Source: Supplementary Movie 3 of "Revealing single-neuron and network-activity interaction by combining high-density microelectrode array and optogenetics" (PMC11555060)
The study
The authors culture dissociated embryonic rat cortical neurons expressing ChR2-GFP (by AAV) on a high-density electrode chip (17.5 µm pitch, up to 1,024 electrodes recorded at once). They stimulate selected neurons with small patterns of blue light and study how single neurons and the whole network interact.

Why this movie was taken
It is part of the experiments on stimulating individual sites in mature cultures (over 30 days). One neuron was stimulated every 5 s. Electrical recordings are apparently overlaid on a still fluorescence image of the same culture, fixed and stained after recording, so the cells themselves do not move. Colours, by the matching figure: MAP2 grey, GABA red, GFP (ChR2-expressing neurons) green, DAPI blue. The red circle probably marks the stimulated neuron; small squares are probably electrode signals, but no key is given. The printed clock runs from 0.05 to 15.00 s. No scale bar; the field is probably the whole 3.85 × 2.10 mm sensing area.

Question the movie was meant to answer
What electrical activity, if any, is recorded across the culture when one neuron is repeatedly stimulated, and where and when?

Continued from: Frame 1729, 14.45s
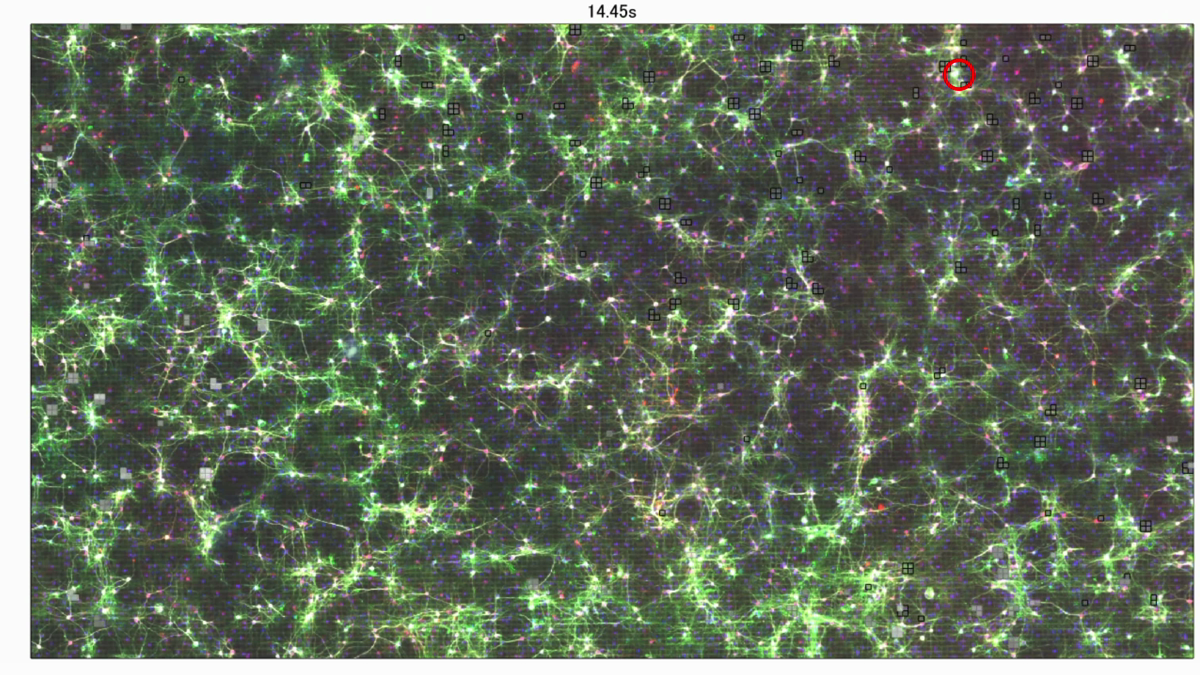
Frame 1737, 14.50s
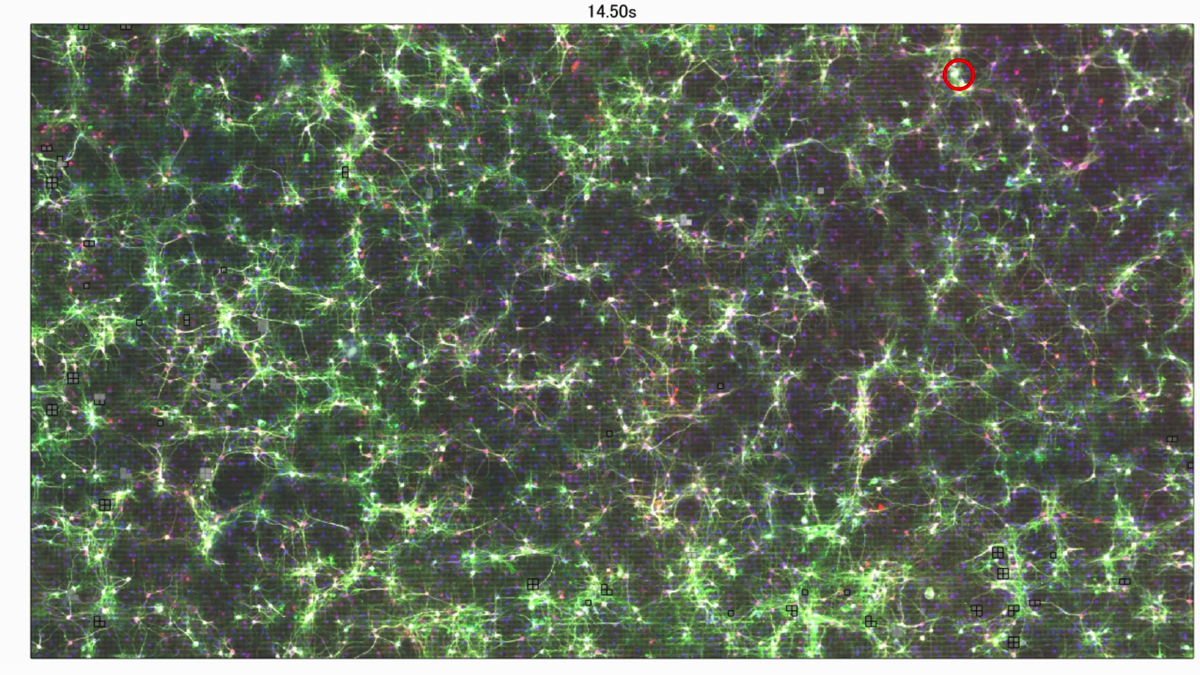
The third burst has collapsed, with the culture's lower and far margins the last large groups to fade. By 14.50 s the outlines across the target's half have gone. New outlines mark sites along the lower edge and far side that last fired about 14.40 s, roughly 100 ms after much of the upper network. The few filled patches left in the far half are fading after firing near 14.45 s.

Only two sites fire now, roughly 0.6 and 1 mm from the target. The same two fired at 9.50 s, at the same phase of the cycle, so they may be a timed response of their own rather than the tail of the burst. No neighbours follow.

The first burst's second surge, with nearly 100 sites at this phase, is not repeated, and this burst involved about 130 sites against about 200. Synapses probably had too little time or capacity to recover for a second round of recurrent excitation.

The target's electrodes no longer show activity.

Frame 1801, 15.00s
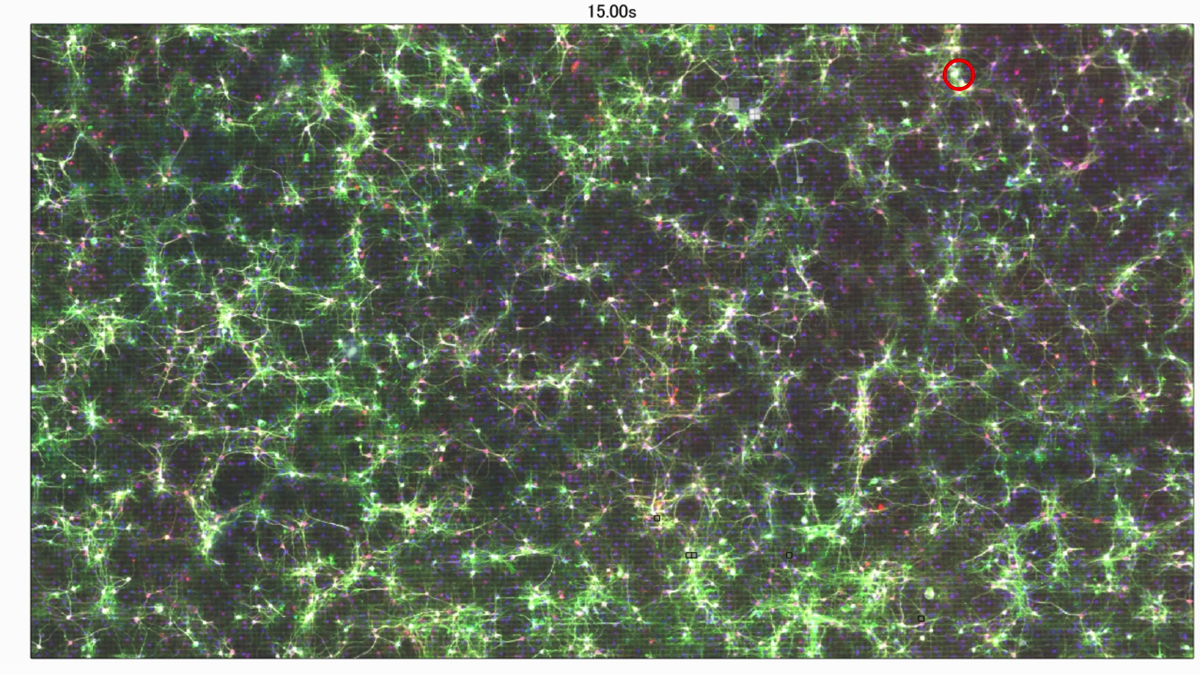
The network is quiet after its third burst apart from isolated local firing. By 14.60 s almost every marker has gone and no second surge has followed. Spiking had largely ended by 14.45 s, some 350 ms after the rim site's first marker at 14.10 s. Only a few scattered sites fire through 14.95 s, as in the quieter stretches between bursts, so the silence need not mean that neurons are still held down.

At 15.00 s neurons in the upper-central MAP2-rich cluster, about 0.7 mm from the target, fire together. The same cluster fired at 5.00 and 10.00 s, so this is another response on the 5 s timetable rather than random recovery. No wave follows before the movie ends.

Across three cycles the site on the circle's rim starts firing at 4.10, 9.10 and 14.10 s, its neighbours follow one step later and a burst ensues. That site is never active outside these episodes. This strongly suggests that stimulating the target triggers the bursts. It does not prove that a single cell did so: the electrodes sit at the circle's edge, the light is not shown, and a light artefact at that moment could mimic the first marker.

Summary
This mature network of rat cortical neurons alternates between small local groups of firing and brief bursts that cross the whole culture. Excitatory synapses probably recruit neurons until transmitter depletion, after-hyperpolarisation or inhibition stops them. MAP2, GABA and GFP show the circuit's anatomy; only the electrode markers report activity.

Each burst begins at the target. A site on the circle's rim, about 45 µm from its centre, starts firing at 4.10, 9.10 and 14.10 s. Neurons within about 0.6 mm follow one 50 ms step later. Activity then hardly spreads until 150–200 ms after the rim marker, when dozens of sites fire, and it crosses 3 mm within about another 100 ms. The first burst recruits about 200 of 237 active sites and surges again in the lower half at 4.50 s. The second and third recruit about 120 and 130, end after about 350 ms and lack that surge. Between bursts, groups fire without igniting the network, about half of their firings repeating exactly 5.00 s later.

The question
The movie largely answers this. Activity starts at the target at 4.10, 9.10 and 14.10 s, spreads first through the upper network around it and reaches the far edge 200–300 ms later. The rim site fires only in these episodes, and other groups on the same 5 s cycle start no burst. Stimulation of the target is therefore the likeliest trigger, consistent with the authors' caption calling it a leader neuron. Other cultures also contain neurons that fire early in bursts and respond early to stimulation (PMC3704672). The movie does not prove that one cell is enough. The light is not shown, the leading electrodes lie at the circle's edge, a light artefact could mimic the first marker, and lower neurons fire in the same step at 9.10 s. The 50 ms steps cannot resolve spike order.

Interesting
First, the groups between bursts keep a timetable. They return at 5.00 s and keep to a 125 ms rhythm, as if up to 40 places were lit in turn, each once per 5 s. If so, the movie contains its own comparison: many local stimuli, and only the target's is followed by a burst. Confidence is high for the repeat and moderate for the cause. Light timestamps and a shuffled stimulus order would test it.

Second, every burst waits. The evoked local firing holds for 150–200 ms before it spreads, far longer than axonal conduction, which at 0.46 m/s (PMC10444024) crosses 3 mm in about 7 ms. Ignition may require slowly building recurrent excitation. Confidence is high for the delay and moderate for the cause. Millisecond recordings over many trials, with partial AMPA- or NMDA-receptor block, could show what sets it.

Third, bursts two and three are smaller, and mainly the far lower quadrant drops out. Synapses may recover incompletely in five seconds: in other cortical cultures, stimulation rates below 0.1 Hz gave the largest responses (PMC4505148). Confidence is low, with three bursts. Varying the stimulus interval with and without GABA-A receptor block would separate recovery from inhibition.

